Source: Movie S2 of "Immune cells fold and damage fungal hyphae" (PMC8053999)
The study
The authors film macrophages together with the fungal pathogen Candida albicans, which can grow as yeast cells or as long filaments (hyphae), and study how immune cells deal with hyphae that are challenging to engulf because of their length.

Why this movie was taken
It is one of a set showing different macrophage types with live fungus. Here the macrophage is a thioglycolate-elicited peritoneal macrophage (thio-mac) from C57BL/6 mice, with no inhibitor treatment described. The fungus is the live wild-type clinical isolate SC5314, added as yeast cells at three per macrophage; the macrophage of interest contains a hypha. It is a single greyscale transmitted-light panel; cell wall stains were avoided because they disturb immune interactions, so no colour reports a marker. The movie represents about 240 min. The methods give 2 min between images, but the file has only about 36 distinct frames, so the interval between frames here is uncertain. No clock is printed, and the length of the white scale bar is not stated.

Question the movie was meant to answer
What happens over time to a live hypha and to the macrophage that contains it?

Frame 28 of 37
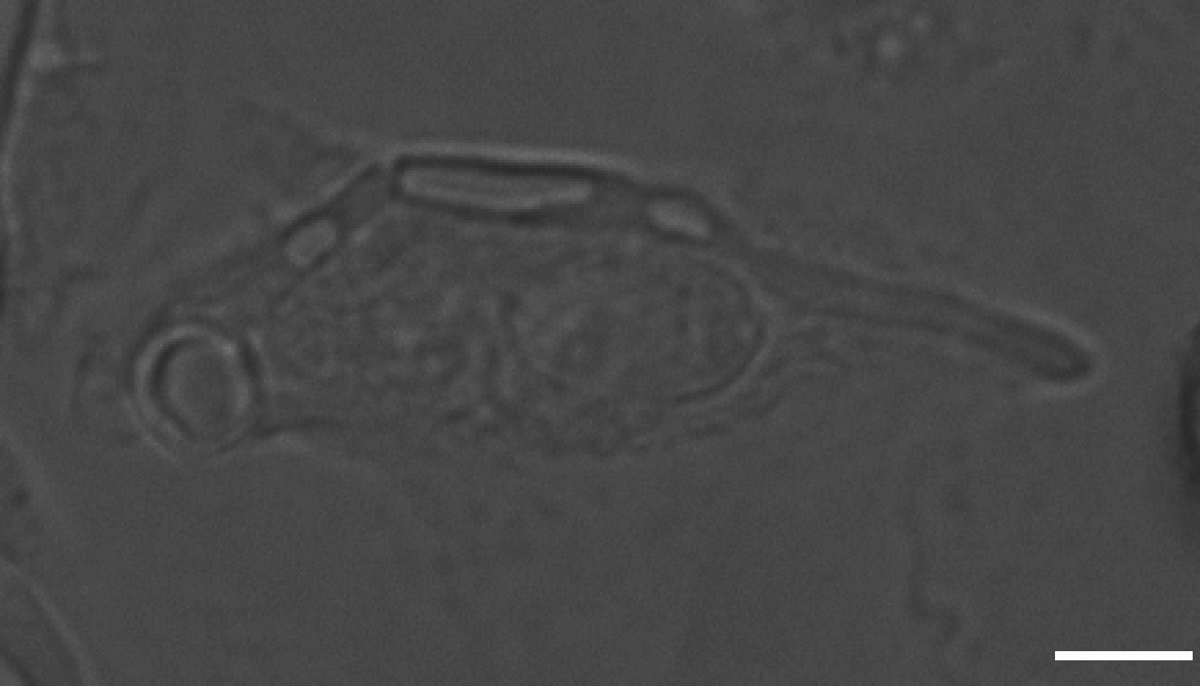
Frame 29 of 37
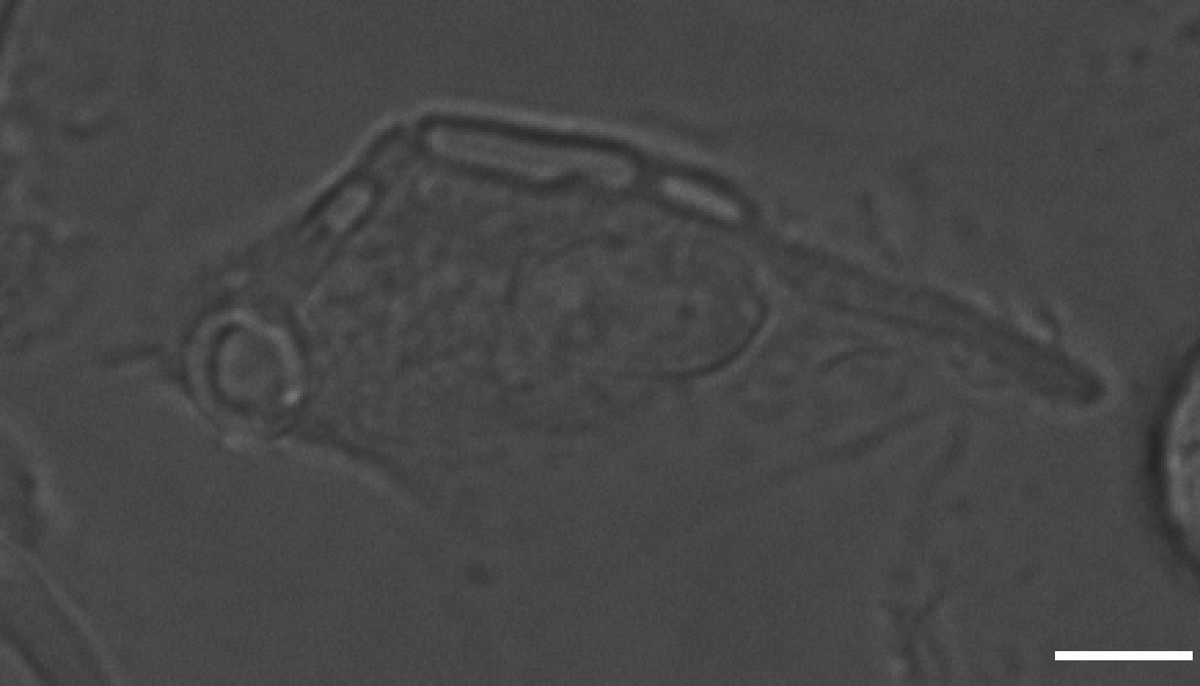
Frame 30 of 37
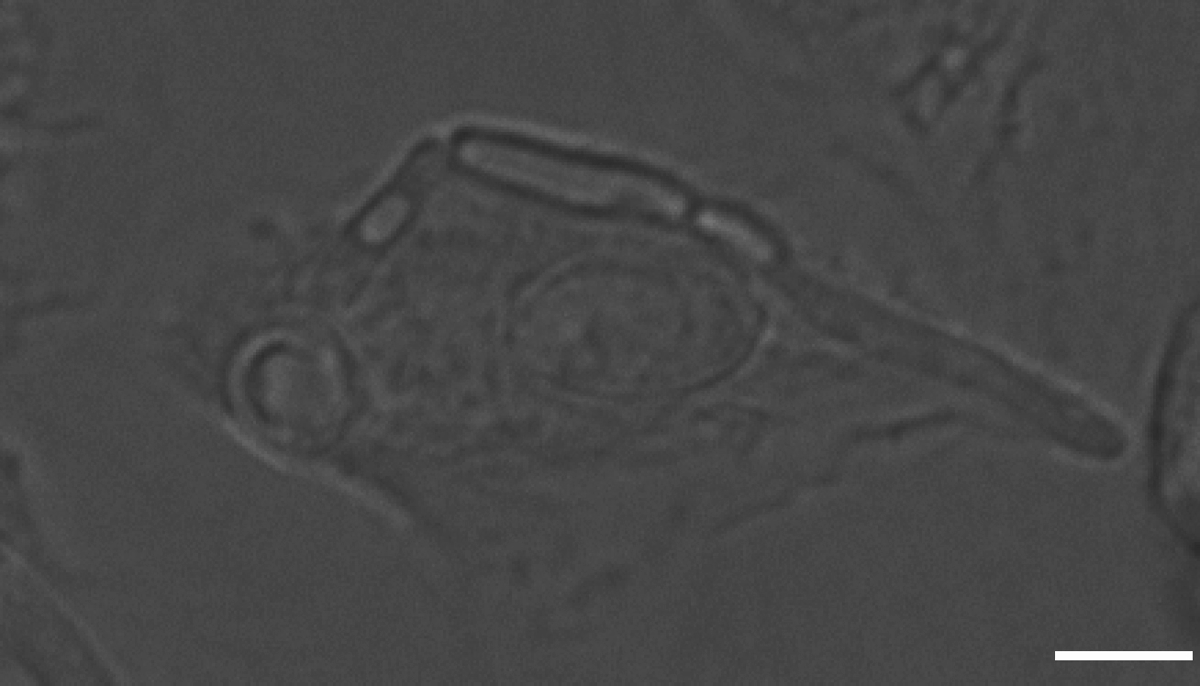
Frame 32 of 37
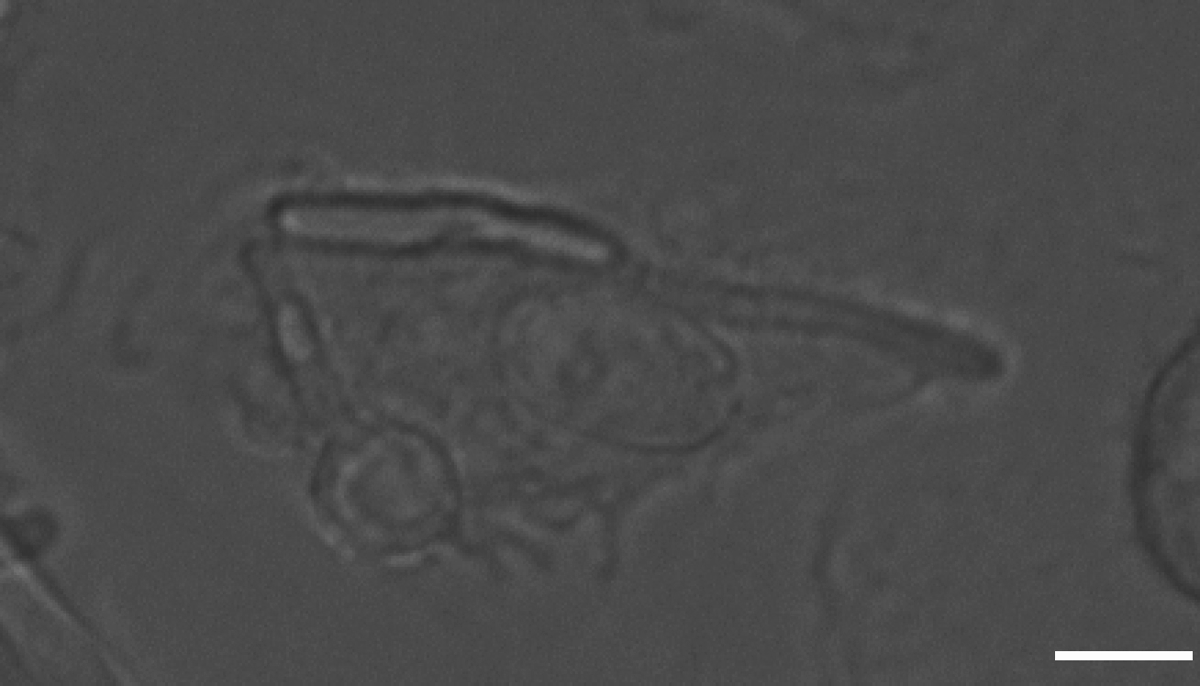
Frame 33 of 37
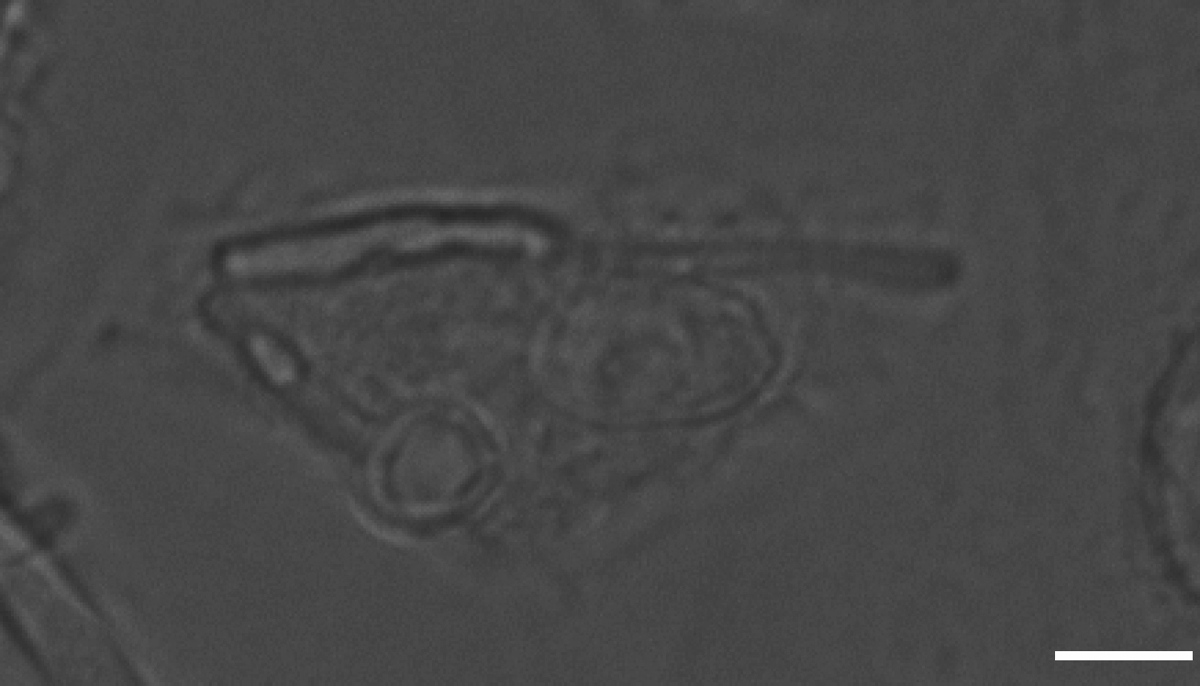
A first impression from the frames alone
The macrophage draws the mother yeast inward at a nearly constant rate during folding, then stops abruptly. Seen: from frame 27 to 34 the yeast moves inward by a similar amount each step, roughly a third of a scale bar by my rough reading. It then barely moves in frames 34-36. The nucleus shifts much less until about frame 32, so the movement is largely internal; after that, part of it is shared with the nucleus. Before frame 27 the yeast mostly moved outward. Established: phagosomes are often carried toward the nucleus along microtubules, and cell rears retract by actomyosin. Inference: a steady pace fits sustained hauling, or a reversal of macrophage polarity with rear retraction, better than a single elastic snap. Folding may therefore be a by-product of retrieving the yeast end while the long arm stays caught. The notes attribute the fold to actomyosin and do not consider this.

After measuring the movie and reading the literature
Folding draws the fungus's yeast end inward
In four of six hypha-folding or rounding events looked at, the yeast end of the fungus ended up drawn inside the macrophage, but in only two did it travel together with the fold from the start, none was truly steady with a sudden stop, and the cause was not tested here.

What failed comes first. The reader proposed a nearly constant inward pace with an abrupt stop, to be tested by subtracting whole-cell movement. In the nucleus frame, inward travel falls to 13 and 27 px per frame from frame 32, so the yeast slows before 34. The steadiness is only radial: full steps vary from 42 to 102 px between 27 and 32, and the fold closes unevenly (160, 120, 111, 104, 86, 58, 47, 42 degrees). Nucleus marks are uncertain by 10-20 px. The long arm is not simply caught either: its tip stays put in 27-31, then the arm slides and rotates in 31-33. The cause could not be tested, as the film has no label or inhibitor.

What stands is the travel itself. The yeast-nucleus distance falls from 529 px (frame 26) to 215 px (frame 34), about 2.3 scale bars, after rising from 299 px at frame 10. From 27 to 32 the yeast comes in 42-54 px per frame, as the reader judged.

Elsewhere, the yeast is drawn in during or after a fold in S1, S4 and one S5 cell, making 4 of 6 events with S2. In S1 it jumps (19 and 25 px), pauses (3 px), then moves at 11 rising to 23 px per frame until frame 56 and settles over the next two frames: similar, but not constant. In the S5 cell the hypha reaches about a right angle while the yeast hardly moves, and the yeast follows later. In S4 the fold is present before the yeast jumps inside. In S3 the cell rounds up around the yeast, and in a second S5 fold the yeast appears to stay at the pole. So fold and travel start together in 2 of 6.

Seen: the short arm keeps its length and swings about a bend; the yeast starts at the cell's pole; the corner becomes the new pole; in S1 strands trail behind the yeast. Inferred: retraction of that pole. The paper's tests on tup1-mutant filaments in bone-marrow macrophages fit this: actin poisons abolish folding, blebbistatin strongly reduces it, colchicine does not, and folding is related to motility, though not governed by it alone. Microtubule hauling is disfavoured for folding; its role in yeast travel was not scored. Growth is an unlikely driver, since path length is flat from frame 28. Force applied along the hypha remains a serious rival, given S4 and S5.

The nearest paper is the source itself. Fig. 1A ii shows this experiment; I found no tracking of the yeast. What is new is a small descriptive detail, seen in few cells.

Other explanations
1. Force applied locally along the hypha or at the septum (actin cuffs, podosome-like structures), the yeast end simply following: about 25%. For: actin rings at septa and some folds (paper); fold before most yeast travel in S5 and S4. Against: in S1 and S2 both run together from the start.

2. Microtubule/dynein hauling of the yeast-containing phagosome: about 8%. For: large phagosomes travel persistently to the nucleus (PMC5719076). Against: colchicine does not impair folding, though that was tup1 filaments in BMDMs and did not score yeast travel. Speed is low: if the yeast is about 5 um and frames about 6.5 min apart (both assumed), 48 px/frame is about 0.3 um/min, against 2.3 um/min for 3 um phagosomes. A heavy load could slow a motor. On the same kind of assumption S1 is several-fold faster, so speed is weak evidence.

3. Growth-driven buckling: about 5% as the drive of closure; it may pre-load the hypha. For: the hypha had lengthened to span the cell. Against: path length flat from frame 28 while the angle closes by about 80 degrees; fixed hyphae also fold.

4. Elastic snap: about 4% for S2 (at least six frames of travel). But S4 shows one jump of about 50 px between kept frames 633 and 635 (rough reading, about 0.8 yeast diameter) and little after it.

5. Artefact (focus, drift): under 3%; the angle change is internal to the hypha.

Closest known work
PMC8053999 (opened; source, nearest): same event, with actomyosin and motility as explanation. Left as new: only a description of when and how the yeast end moves relative to the fold.
PMC5719076 (opened, passages): large phagosomes move persistently to the nucleus at about 2.3 um/min, then become passive; dynein-dependent. Same: persistent inward travel ending near the nucleus. Differs: beads, faster, no filament or fold.
PMC10581180 (opened, passages): Cx43 and actin rings promote folding of C. albicans hyphae; the keyword search returned no passage on movement of the yeast end.
Seen only as titles/abstract openings: PMC3305454, PMC6134096, PMC4752818.

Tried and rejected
Automatic whole-frame ring search locked on to other structures in many frames; replaced by seeded fits. A propagating tracker in S1 lost the yeast after frame 47 (numbers not used); replaced by seeded fits. Background estimate in S1 wanders by up to about 6 px, so its small steps are uncertain. Template matching of the nucleus correlated weakly; used only as an error estimate. Rejected: constant pace until 34; abrupt stop in the nucleus frame; long arm caught throughout (holds for 27-31 only); folding as a general by-product of yeast retrieval. Disfavoured: microtubule hauling. Not possible: stage drift in S2 (no fixed landmark), 2-min sampling (file has 37 frames), any test of cause.

